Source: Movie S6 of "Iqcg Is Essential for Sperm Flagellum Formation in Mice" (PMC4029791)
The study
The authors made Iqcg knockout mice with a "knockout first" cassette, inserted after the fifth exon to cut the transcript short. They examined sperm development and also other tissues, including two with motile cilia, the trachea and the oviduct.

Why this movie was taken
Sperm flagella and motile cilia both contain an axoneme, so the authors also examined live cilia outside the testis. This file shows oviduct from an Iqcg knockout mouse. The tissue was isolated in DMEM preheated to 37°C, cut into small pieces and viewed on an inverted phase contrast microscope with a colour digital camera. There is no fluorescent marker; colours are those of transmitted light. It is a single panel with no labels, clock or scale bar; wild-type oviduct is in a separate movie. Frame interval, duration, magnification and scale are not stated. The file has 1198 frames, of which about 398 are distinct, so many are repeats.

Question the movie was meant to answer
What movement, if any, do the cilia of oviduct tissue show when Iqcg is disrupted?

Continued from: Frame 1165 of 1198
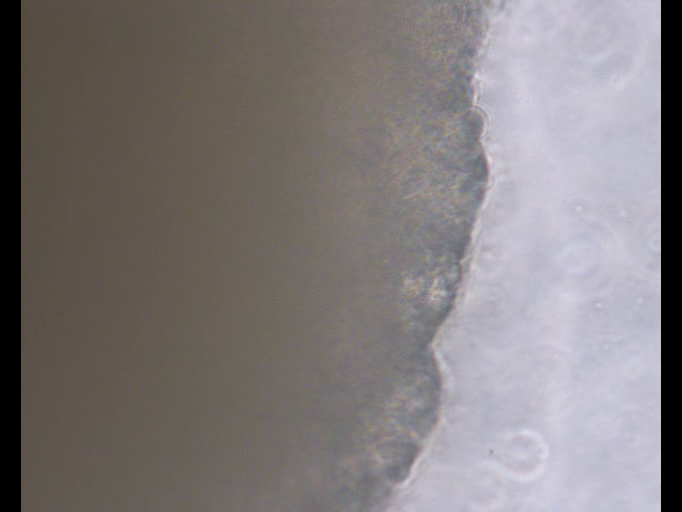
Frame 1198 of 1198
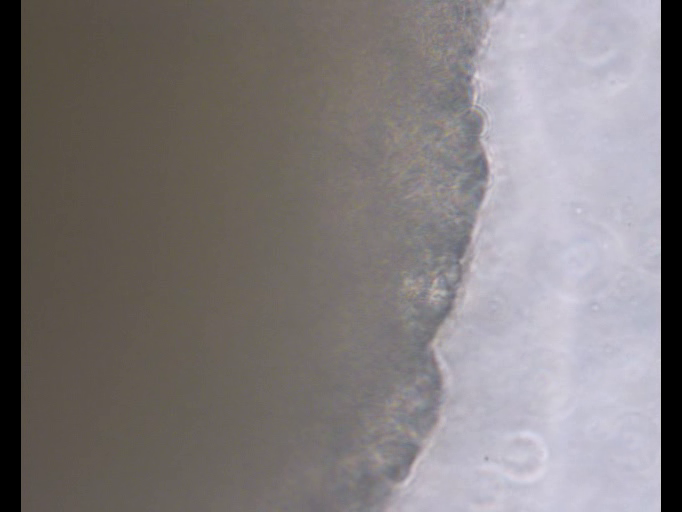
The fluid beside the knockout epithelium carries its weak downward current to the end of the movie, now unevenly. The dark speck by the lower ring drifts steadily down and tissueward, ending its brief outward turn, while a pale body opposite the notch takes a similar but shorter course and a bright speck higher up barely moves.

The two bodies nearest the margin above the notch are the most useful test of pumping here. One fades without being carried along the edge, and the other gains a ring-like outline while creeping only slightly down, so both probably shift through focus. The cilia beside them are beating, yet do not drive strong transport at that depth; their flow may be confined to a thinner layer.

The fringe ends as it began, flickering rhythmically on a tissue that has kept its shape and slid only slightly along its own edge. Over the whole movie the beating is steady while the drift reverses and pauses. Oviduct axonemes can therefore beat without IQCG, and the distant drift owes more, probably, to convection or residual flow.

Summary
Oviduct multiciliated cells move fluid when dynein arms slide axonemal microtubules and regulatory links convert that sliding into bending. IQCG's algal counterpart, DRC9, belongs to the nexin-dynein regulatory complex, so its loss could alter the beat.

In this knockout fragment the cilia beat from the first frames to the last. The apical fringe flickers rhythmically, most strongly between the upper lobe and the notch and more weakly on other stretches, while bare border with equal contrast stays quiet. The strength shows no lasting change and no pause. The epithelium keeps its shape and slides only slightly along its own edge. The medium drifts slowly and inconsistently beside it: circulating by frames 85–304, in opposite directions by 364, slowed or reversed by 421, almost stopped by 466–535, tissueward by 706, down the margin by 781, nearly still by 853 and weakly downward by 1165–1198. The beating does not change with these turns, so they fit convection or residual flow better than ciliary pumping. Real times are unavailable because the frame interval is unknown.

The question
The movie shows that oviduct cilia still beat when Iqcg is disrupted. Frame-to-frame change in the fringe above the notch is about four to five times that of quiet border, and far more than the tissue's own shake could cause. Its dominant rhythm repeats about every five frames, and a line projecting beside the rounded cell above the notch, probably a cilium or tuft, changes length and angle. The border of the wild-type oviduct also flickers, as a more continuous band.

The movie does not show that the beating is normal. The camera may alias it: wild-type mouse oviduct cilia have been measured at about 12 beats per second (PMC13246696). Waveform is unresolved, and no tracer lies in the cilia's own layer. Particles in the wild-type movie move faster per frame, but scale, timing and fragment differ, so that is not evidence of weaker pumping.

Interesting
1. Sperm tails and cilia can depend differently on this complex. Iqcg loss disrupts sperm tail formation in mice (PMC3931569), yet these cilia beat. Other subunits differ: mice without DRC7 have defective sperm but motile brain cilia (PMC6994161), whereas loss of DRC2 or DRC4 impairs tracheal flow (PMC11910659). IQCG may be dispensable for beating in oviduct cilia, or another protein may compensate. High-speed imaging of stroke and rate, with protein staining in both tissues, would test this.

2. The drift changes course while beating stays steady (frames 304–466, 706–853). I am confident of both, and moderately favour convection over hidden folds. Beads close to the cilia, at controlled temperature, with and without a dynein inhibitor would separate these.

3. The large ring-shaped body facing the lower lobe slides down the margin by about two-thirds of its own width by frame 535, and lies farther out by 1198, which argues against attachment to the dish. It could be a shed cell or vesicle. Focal series and membrane, nuclear and viability dyes would identify it.

4. The rounded cell on the upper margin stays attached throughout, its outline varying mainly with focus. It could be a secretory protrusion, an extruding cell or a dissection bleb. Staining for PAX8, acetylated tubulin and cleaved caspase-3 in knockout and wild-type tissue would help.

